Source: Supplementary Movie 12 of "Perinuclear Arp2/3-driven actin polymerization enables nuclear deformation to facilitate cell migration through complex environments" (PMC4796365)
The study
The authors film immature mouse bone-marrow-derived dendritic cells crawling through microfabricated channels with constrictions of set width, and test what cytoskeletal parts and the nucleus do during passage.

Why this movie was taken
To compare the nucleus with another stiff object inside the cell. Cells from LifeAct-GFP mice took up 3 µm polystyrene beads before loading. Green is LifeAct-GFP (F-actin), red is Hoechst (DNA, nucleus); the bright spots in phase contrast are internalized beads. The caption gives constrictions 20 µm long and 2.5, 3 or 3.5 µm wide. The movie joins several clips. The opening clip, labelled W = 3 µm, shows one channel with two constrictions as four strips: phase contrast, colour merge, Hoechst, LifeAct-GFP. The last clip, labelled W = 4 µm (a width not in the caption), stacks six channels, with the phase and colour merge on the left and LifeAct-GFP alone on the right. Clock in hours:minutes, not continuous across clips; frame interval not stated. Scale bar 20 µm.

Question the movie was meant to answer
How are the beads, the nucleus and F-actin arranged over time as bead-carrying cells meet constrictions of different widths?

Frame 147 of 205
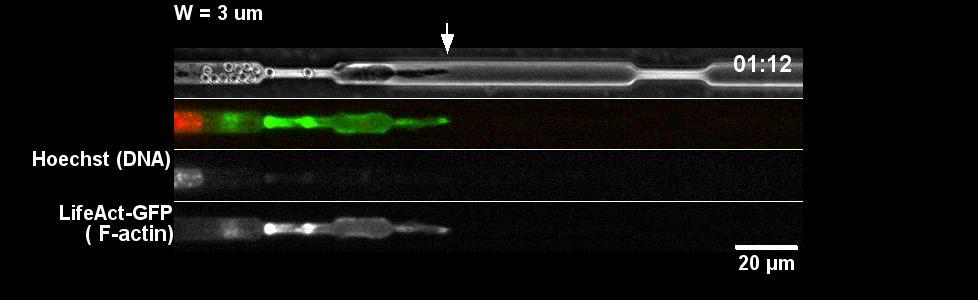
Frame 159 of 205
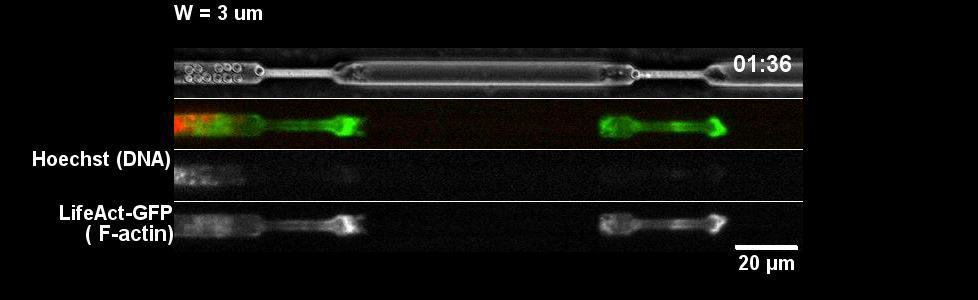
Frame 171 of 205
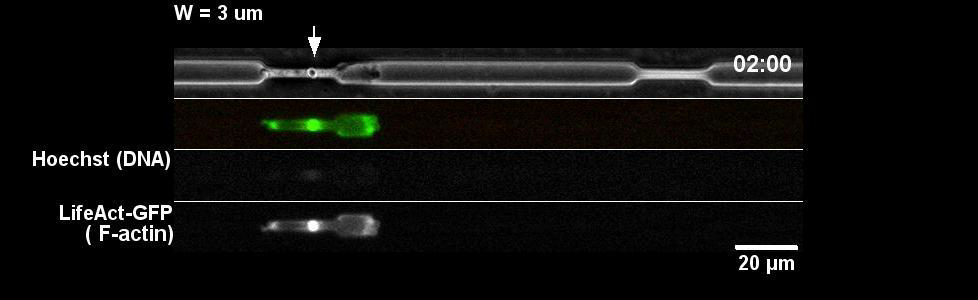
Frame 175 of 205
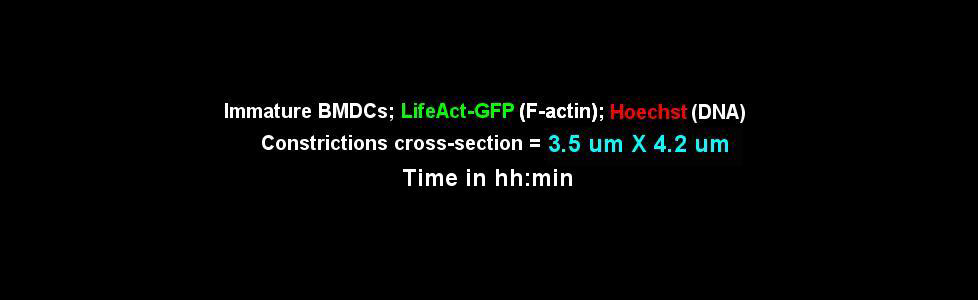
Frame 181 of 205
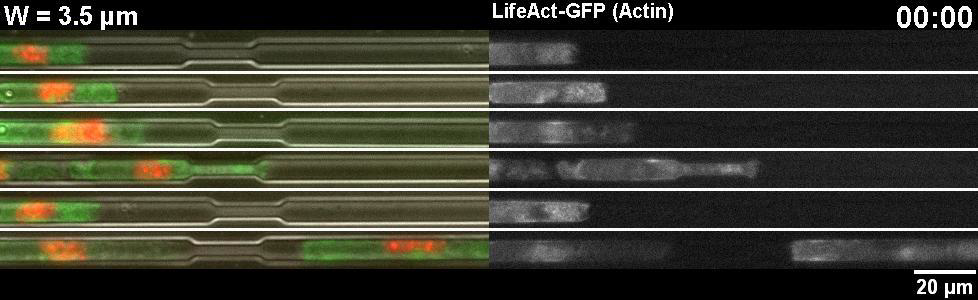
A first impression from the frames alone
A cell fragment without a nucleus repolarises, enters gaps and reverses repeatedly. Frames show: after rupture and recoil, the remnant has no compact nuclear Hoechst signal. It moves about 60 µm toward the second gap in about four minutes (151-156), threads into it, comes back to the first gap by 164, then pushes a new front forward again (167-172). Established: cytoplasts of other cell types can migrate, and a nucleus may be dispensable for polarity in 1D and 2D. Inference: in dendritic cells, choosing a direction, entering a pore and reversing may need only cortex and cytoplasm. Here the fragment arose spontaneously and carried a rigid body. n = 1.

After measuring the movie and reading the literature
Torn-off cell piece without a nucleus keeps crawling
One piece torn from a bead-carrying dendritic cell, with no detectable nucleus, kept moving after separation, entered two narrow gaps without wholly clearing either, and turned round twice; motile nucleus-free dendritic cell pieces are already described in print.

What cannot be tested comes first. This is one fragment, with no flow tracer, membrane dye or nuclear-envelope marker and no inhibitor. Active propulsion, membrane sealing and the cause of tearing are therefore inferred.

A dendritic cell full of 3 µm beads crosses a 3 µm gap, leaves most beads at the entrance and pulls on. Its long tail breaks in the second gap at frame 145, labelled 'Cell rupture', and recoils. The nucleus has already left the view. A second, nucleated cell then arrives from the left and touches the remnant. GFP between them does not reach background until 153, so the earlier motion in the finding cannot be called independent.

From 153 to 174, 42 minutes, the piece is separate. It runs right into the second gap; its rear stays at the entrance while the front leaves the view. At 158 most of its body lies in or beyond the gap with the bead still behind. It then reverses, returns at 9-20 µm/min, enters the first gap from the far side, pauses, and spreads forward again at 166-169 before stalling. That is two reversals and entry into two of two gaps, but the whole piece cleared neither in the direction of entry. LifeAct stays near 5500 when fully in view, as expected of one object. Hoechst is near cytoplasmic level, and the strongest spots are about 1-3% of a nucleus, which excludes a whole nucleus but not a micronucleus.

Some measurements go against self-propulsion. Neighbour and piece move left together in four of five usable intervals, and the LifeAct-bright end does not consistently lead. For it: the opposite step at 153-154, stretching with a fixed rear at 154-157, and forward spreading with no neighbour in view at 166-169. I put active crawling at about 75%. The claim that cortex and cytoplasm suffice is untested, because microtubules, centrosome and organelles may be present and the channel offers only two directions.

The paper uses this experiment for actin around beads. Beyond the movie labels I found no account of the fragment in the text passages, Figures 1 and 6, or the supplement search and table page. The phenomenon is known: dendritic cells lacking microtubules or Lfc tear into migratory cytoplasts in microchannels, and enucleated dendritic cells and Dock8-deficient fragments migrate. What remains is a single case in an untreated, bead-laden cell, with none seen in sampled frames of three other movies.

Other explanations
1) Bulk flow, pressure or a push by the neighbour (about 18% as main cause). For: both go left in 4 of 5 usable intervals, 158-162 (neighbour edge -7 to -19, piece edges -13 to -45 µm per 2 min). Against: 153-154 the piece goes right (+26 and +38 µm at its ends) while the neighbour's edge goes -4; piece elongates with its rear fixed at 154-157; 166-169 its right end gains 10, 6 and 5 µm with no neighbour GFP left in view. A neighbour or flow outside the view cannot be excluded.
2) Tether to a nucleated cell: not excluded before 153. Afterwards the left side is clear; from 158 both ends are in view. At 155-157 the right end is hidden. About 5%.
3) Micronucleus or DNA speck: the weak spot (about 1-3% of a nucleus) may be that, debris, bead autofluorescence or bleed-through. Unresolved; not a whole nucleus.
4) Piece partly from the second cell by fusion or pinching: possible; GFP right of gap 1 is about 8000 at 145-151 against 5500 in the free piece, but it then includes some of the second cell.
5) Splice or another object: unlikely; clock continuous, GFP mass conserved.

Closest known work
Nearest: PMC7265309 (Kopf 2020, passages opened). Nocodazole-treated dendritic cells rupture into 'motile pieces' in path-choice channels; Lfc-/- cells show 'auto-fragmentation into migratory cytoplasts' in more than 25%. Same: dendritic cells, microchannels, motile nucleus-free pieces. Differs: perturbed cells, torn by competing protrusions at a junction, in a CCL19 gradient; linear channels did not cause loss of coherence; no bead.
PMC12307229 (2025, passages opened): enucleated LifeAct dendritic cells migrate under agarose; Dock8-/- fragments, especially from the leading edge, are often motile and chemotactic, with rear fragments also counted. Differs: collagen or agarose, no bead-anchored untreated fragment in gaps in the passages read.
PMC13419584 (preprint, passages opened): anuclear neutrophil cytoplasts move in lung capillaries, about 1.2-fold faster than nucleated cells.
PMC7500557 and PMC4552846: search openings only. Renkawitz 2019 (memory; guessed id would not open) and Graham 2018 (cited, not opened) are leads.
Left as new: one untreated, bead-carrying rear piece that enters two gaps and reverses.

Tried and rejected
Whole nucleus hidden in the piece: rejected. Splice or unrelated returning object: rejected. Autonomy at 147-152: not accepted, contact with the neighbour not excluded. LifeAct-bright end as a marker of direction: tested, inconsistent. Full passage of a gap: not shown; rear or bead stays in or at each gap in the direction of entry. Sibling fragments in Movies 13, 4, 1 and the 2.5 µm clip: none in sampled frames.

